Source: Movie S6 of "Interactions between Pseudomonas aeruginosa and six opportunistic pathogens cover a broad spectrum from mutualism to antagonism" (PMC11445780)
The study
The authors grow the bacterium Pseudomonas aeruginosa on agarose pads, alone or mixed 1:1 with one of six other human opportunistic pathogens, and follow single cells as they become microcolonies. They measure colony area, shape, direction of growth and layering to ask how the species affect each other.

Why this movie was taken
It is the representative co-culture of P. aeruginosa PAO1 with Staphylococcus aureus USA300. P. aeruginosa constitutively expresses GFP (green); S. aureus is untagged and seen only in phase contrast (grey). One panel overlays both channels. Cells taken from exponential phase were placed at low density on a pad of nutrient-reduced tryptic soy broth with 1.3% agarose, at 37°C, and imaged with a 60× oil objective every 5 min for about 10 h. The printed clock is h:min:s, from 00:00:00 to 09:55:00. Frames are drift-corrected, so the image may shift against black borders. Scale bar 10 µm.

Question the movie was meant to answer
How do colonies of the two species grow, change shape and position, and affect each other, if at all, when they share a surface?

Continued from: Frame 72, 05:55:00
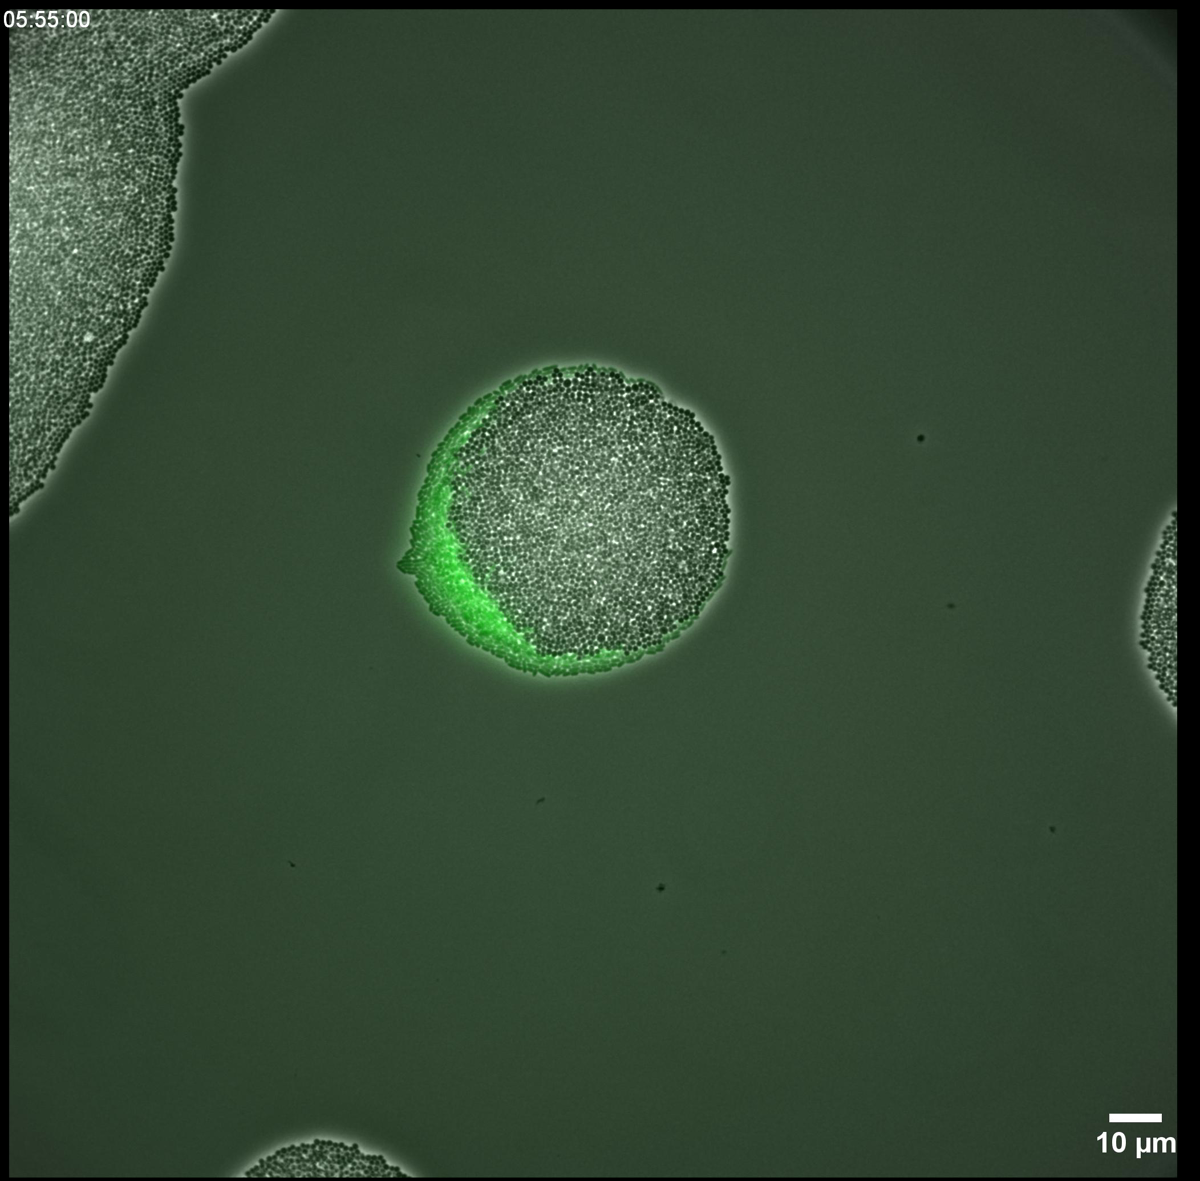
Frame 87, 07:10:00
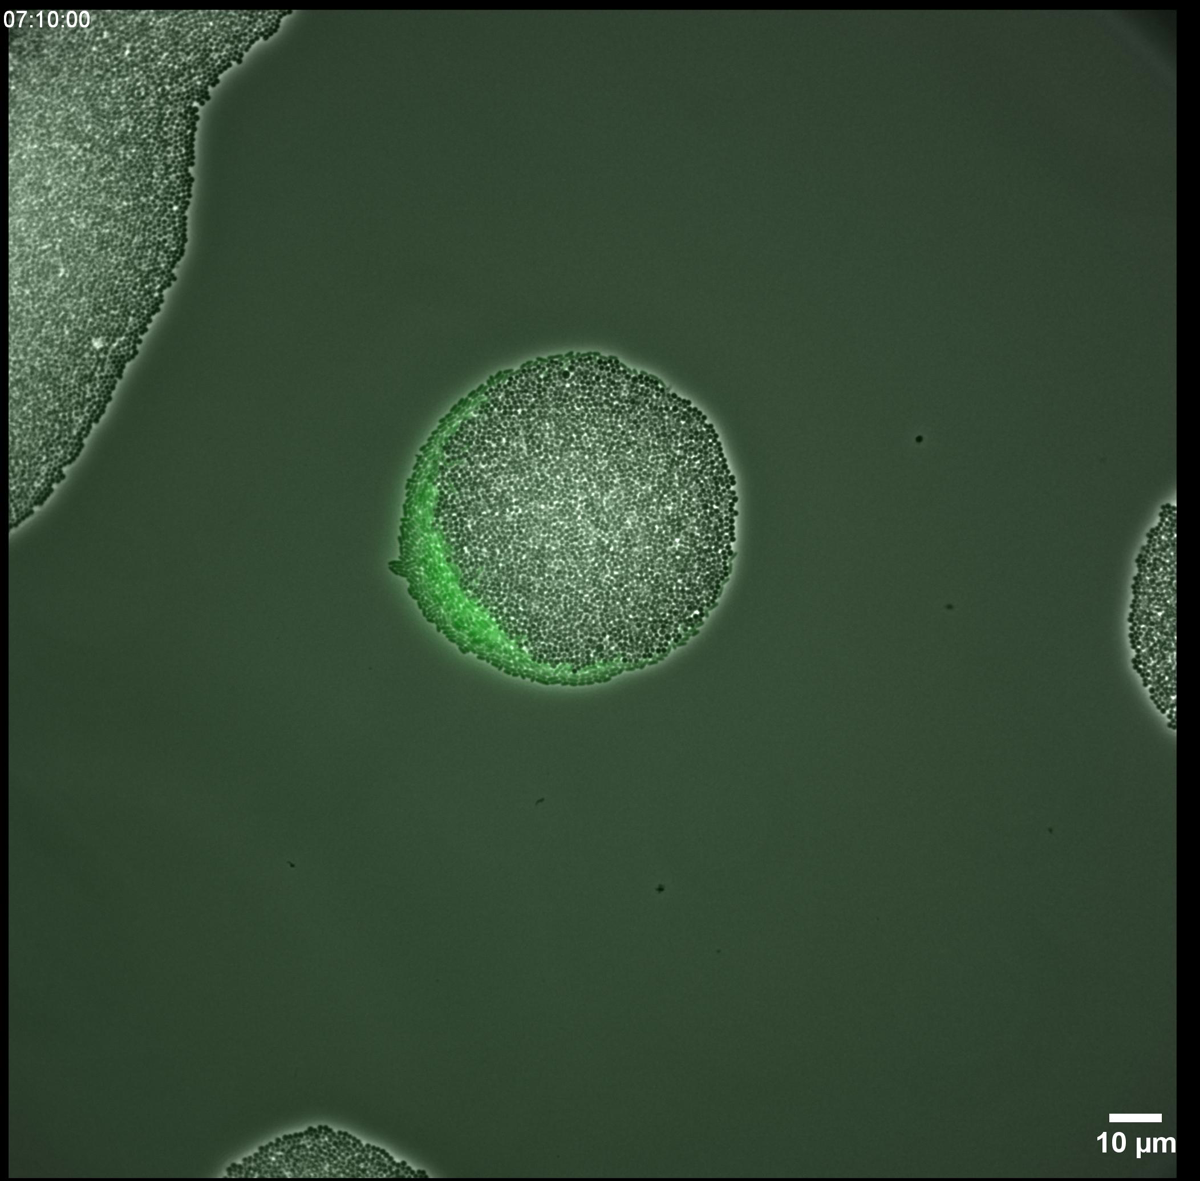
Both species are settling into a shared slowdown. S. aureus widens only from about 53 to 57 µm in 75 minutes, roughly 1.15-fold in area, with most of the gain coming early. The S. aureus colonies without P. aeruginosa contact (probable identity) slow in parallel: their fronts advance just 2–3 µm, against 4 µm or more in the previous 50 minutes. Contact therefore does not explain the change. Depletion of the diluted broth or low oxygen is more likely, though a diffusible P. aeruginosa inhibitor could reach every colony. The cocci stay intact, with no visible lysis.

P. aeruginosa keeps its crescent over about three-quarters of the rim, counting the dim single-file rods at its ends, and rides outward some 1.5–2 µm. Its footprint no longer grows. Its tail tip, previously fixed, shifts about 1.5 µm outward as the crescent nearly absorbs it, suggesting it is now being pushed. Rods at the outer edge are short, about 1.5 µm, and many now point obliquely or outward instead of along the rim. GFP continues to dim. Since expression is constitutive, reduced protein synthesis or poor oxygen-dependent GFP maturation could contribute, but bleaching from repeated imaging could do the same. Contact with cocci is not needed: in the companion movie with Enterococcus faecium, a P. aeruginosa colony that touches nothing dims over similar hours.

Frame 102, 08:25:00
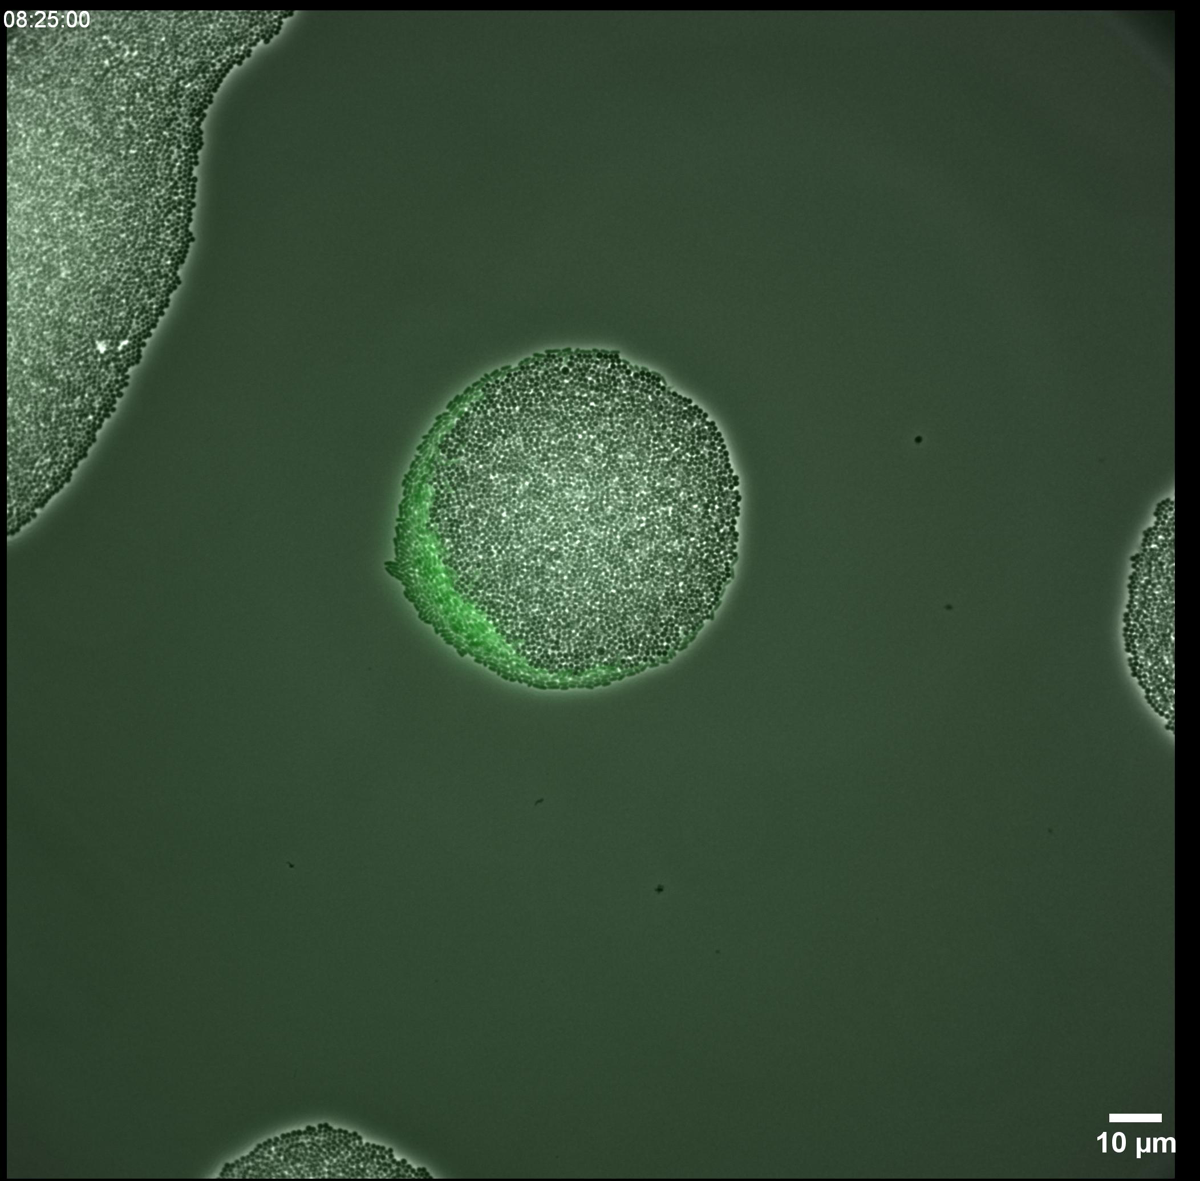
Both species have almost stopped growing and seem to be entering stationary phase together. The S. aureus cluster widens only from about 57 to 58-59 µm in 75 minutes, roughly 1.05-fold in area, without any sudden jump. Its free side advances just under 1 µm, and the probable S. aureus colonies that P. aeruginosa never touched advance about 1 µm. This matching slowdown again favours exhausted nutrients, low oxygen or accumulated waste over contact inhibition, although a diffusible inhibitor remains possible. The cocci still look intact and keep their packing.

P. aeruginosa is pushed outward by less than 1 µm, and its remaining tail nub moves with it. The crescent does not close the ring, and apart from the few rods already lodged among the outermost cocci it does not enter the cluster, so the colonies are largely locked in place. GFP dims a little further but stays brightest in the inner band beside S. aureus, with a dimmer outer rim. Since expression is constitutive, this gradient probably reflects stacked rods inside and a thinner layer outside, which fits earlier compression against the cluster.

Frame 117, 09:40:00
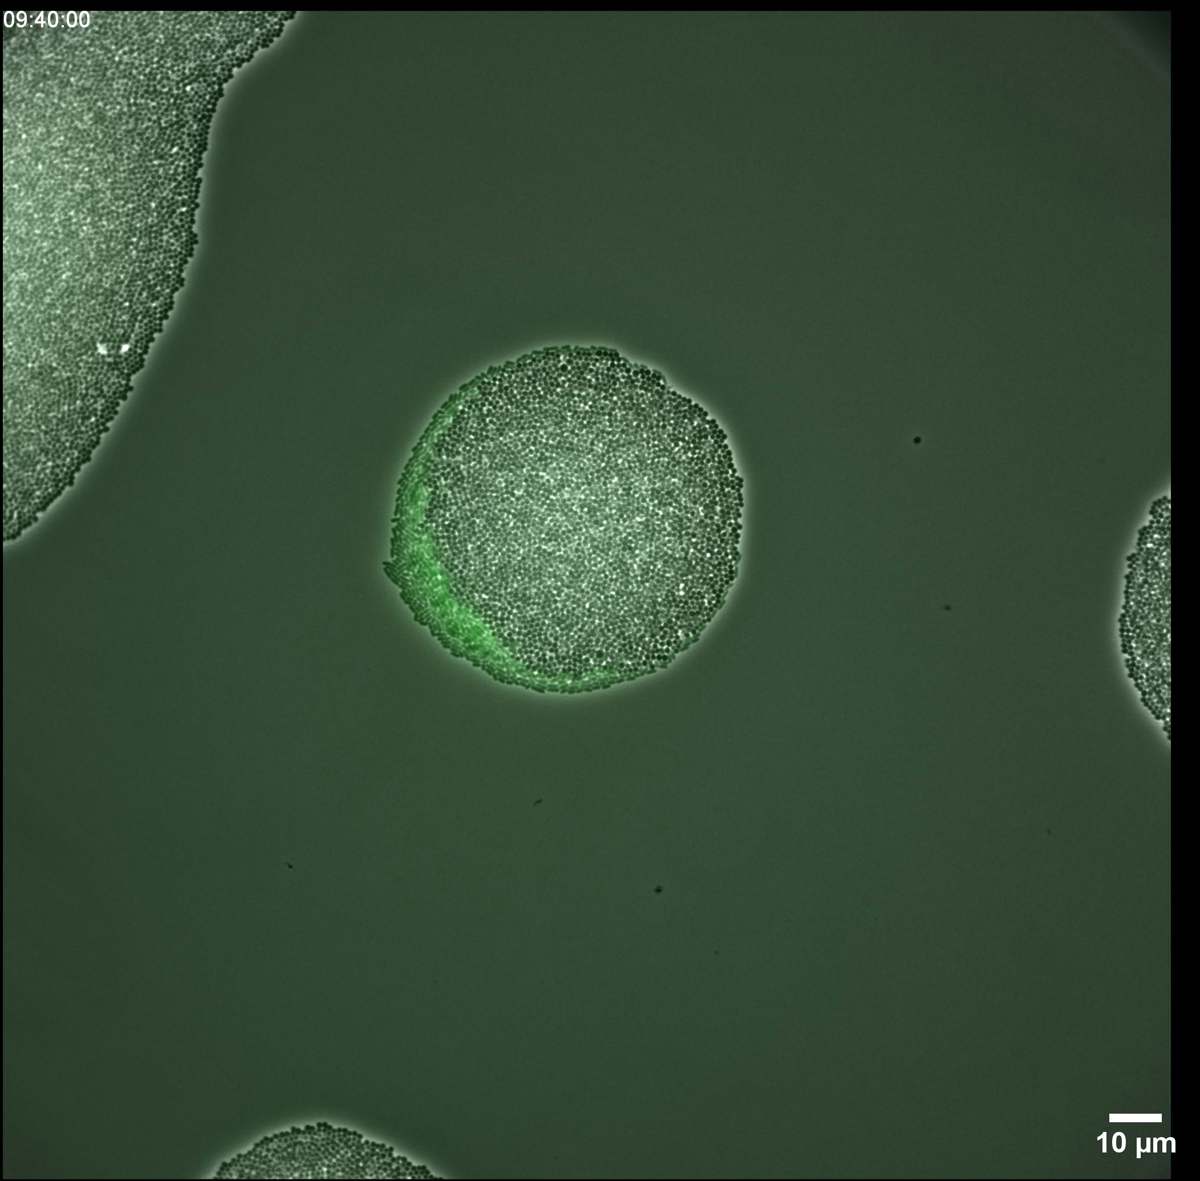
Both species stay in near-arrest, and the mixed colony now looks mechanically stable. S. aureus creeps outward by less than 1 µm on its free side, bringing the cluster to about 60 µm, and its P. aeruginosa coat moves outward similarly little. The probable S. aureus colonies without contact advance by the same small amount. This slow residual growth, shared everywhere, again fits depleted broth or low oxygen, and gives no sign of a contact-specific penalty.

P. aeruginosa neither closes its ring nor leaves the rim, and its tail nub barely shifts, so I see no late spreading or dispersal. GFP dims slightly more, from bleaching or reduced synthesis; this alone does not indicate dying cells.

S. aureus remains visibly intact beside the coat. In other work P. aeruginosa's quinolones and LasA damage S. aureus, especially at high density; here the P. aeruginosa population is probably too small, or the exposure too short, for lysis. Phase contrast cannot exclude loss of viability.

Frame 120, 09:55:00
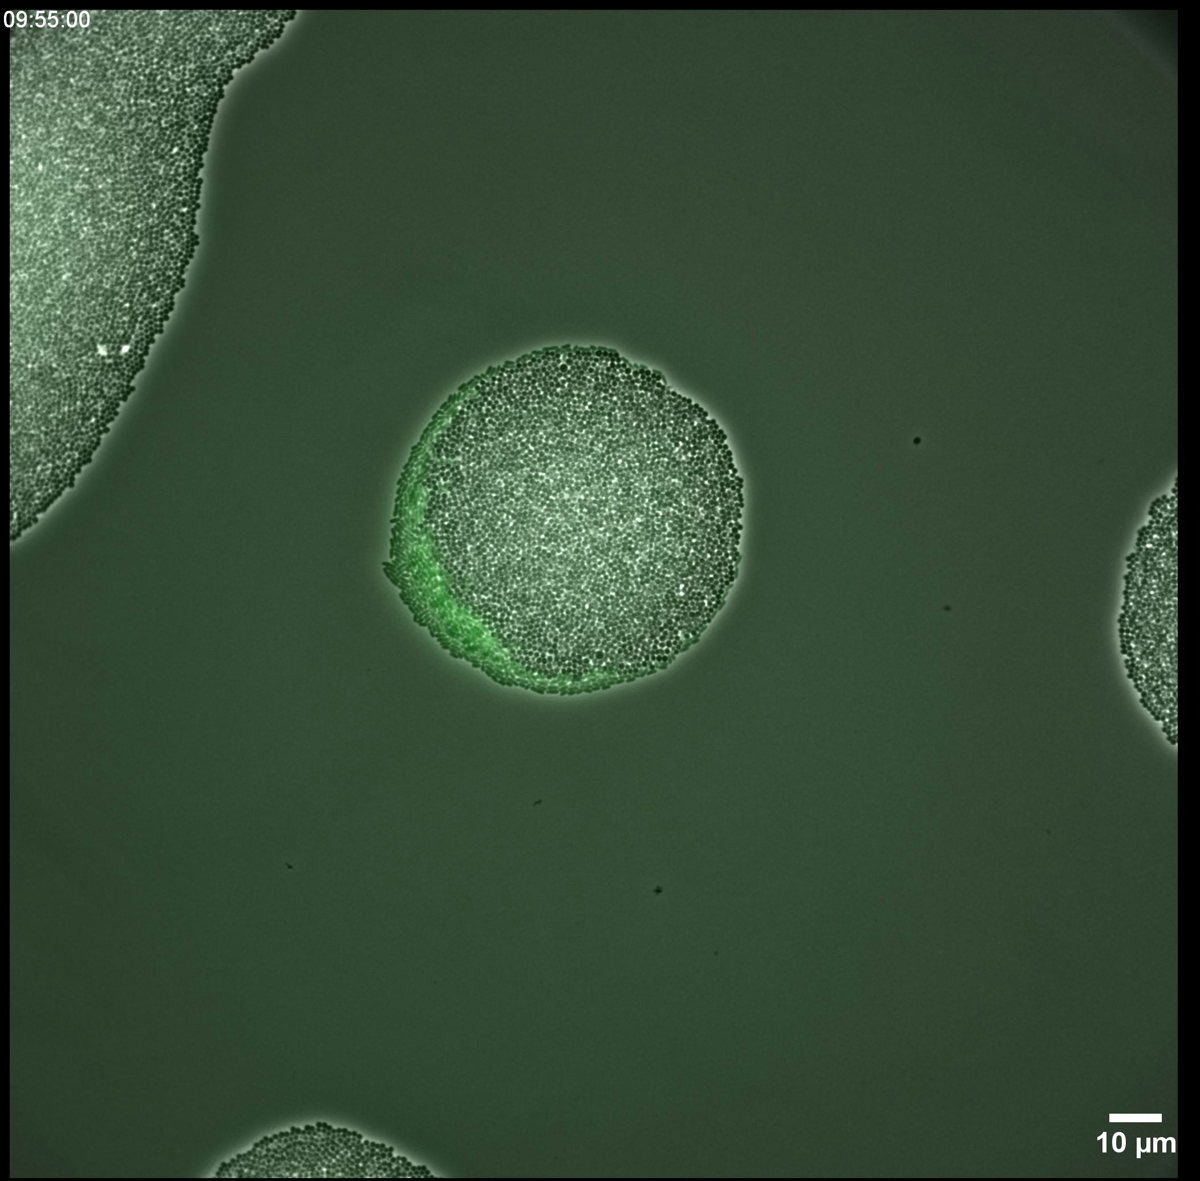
Neither species visibly changes over these last 15 minutes. The S. aureus packing, the P. aeruginosa crescent and its small tail nub all hold their places, and the fronts of the untouched, probable S. aureus colonies do not measurably advance. Growth this slow points to stationary phase in both species, and its arrival in colonies with and without contact still favours a shared limit such as exhausted broth or low oxygen.

Clear GFP now covers only about half the rim, but the dim ends of the crescent are still recognisable as single-file rods, so P. aeruginosa lines about three-quarters of it, as it has since about 4:15.

Over the whole movie, P. aeruginosa reached S. aureus, spread along its edge and probably stacked there, while S. aureus kept dividing, shifted only 2–3 µm away from the contact and carried the coat outward. P. aeruginosa therefore changed shape far more than S. aureus did. A few labelled rods ended up among the outer cocci, and one swollen coccus turned pale on the free rim, but I saw no lysis along the contact and no contact-specific slowing. Without single-species controls, diffusible inhibition in either direction remains possible, as does directed twitching in the first approach.

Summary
Two species with different growth geometries build one mixed colony. At 00:00, four P. aeruginosa rods lie about 16 µm from a clump of about eight S. aureus cocci. Both grow within 30 minutes: rods elongate and slide into an aligned raft, while cocci divide and stay packed. From about 01:00 the near end of the raft bends towards S. aureus, and at 01:40 it touches. From 01:50 rods slide along the rim, on both sides by 02:15, probably deflected by a cluster they cannot push through; bright, blurred GFP there from about 02:30 suggests stacking.

S. aureus then drives the shape, widening from about 20 µm at 03:00 to 57 µm at 07:10, its centre shifting 2–3 µm away from P. aeruginosa, mostly before 05:00. P. aeruginosa is stretched into a crescent along three-quarters of the rim, and its tail is absorbed. P. aeruginosa slows first, from about 03:20; S. aureus fades after about 06:00 and is nearly arrested by 08:25, also in probable S. aureus colonies without contact, which suggests exhausted nutrients or low oxygen. At 09:55 the cluster is about 60 µm wide.

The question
The movie answers this partly. It shows shape and position clearly: between 01:40 and 03:00 P. aeruginosa reaches S. aureus and wraps along its edge, and by 04:15 it is a crescent, while S. aureus stays nearly round and moves little. P. aeruginosa therefore changes shape more, through contact and being carried outward. In earlier work on agarose, P. aeruginosa either grew around S. aureus or was pushed aside and overgrown, the latter mostly with a USA300-type strain (PMC8426923); this pair shows wrapping, then outward pushing.

Effects on growth are less clear. S. aureus shows no contact-specific slowing, and no lysis along the contact. P. aeruginosa gains little footprint after 04:15, but one pair without monocultures cannot show that S. aureus caused this, exclude diffusible inhibition, or tell whether the early bend is directed. The 09:55 frame shows final coexistence, not viability.

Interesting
P. aeruginosa's footprint grows only about 1.7-fold after 03:00, while S. aureus gains eight- to tenfold in area. Total GFP stops rising by about 03:20 and rods shorten, which argues for real slowing as well as stacking. S. aureus could be inhibiting or outcompeting it, but contact may not be needed: with E. coli and E. faecium, P. aeruginosa colonies that touch nothing also stop growing. I am confident of the imbalance, not its cause. Confocal stacks with both species labelled, compared with monocultures, would help.

The P. aeruginosa tail tip stays almost fixed from 04:15 to 05:55 while the crescent advances over its base, and later moves outward with it. Adhesion or agarose friction may anchor it until pushing wins. I am fairly sure of the movement, unsure of the mechanism. Pilus or adhesin mutants and softer pads would test it.

From about 04:35 a few labelled rods lie among the outermost cocci. In other work, piliated P. aeruginosa invades and disrupts S. aureus colonies, whereas pilus mutants grow around them (PMC11389416); here the rods mostly stay outside, so these few were probably engulfed by advancing cocci. A pilus mutant would test this. Separately, one coccus on the free rim swells and turns pale at 02:40. It could have lysed spontaneously or under a diffusing factor; a viability dye and S. aureus alone would separate these.

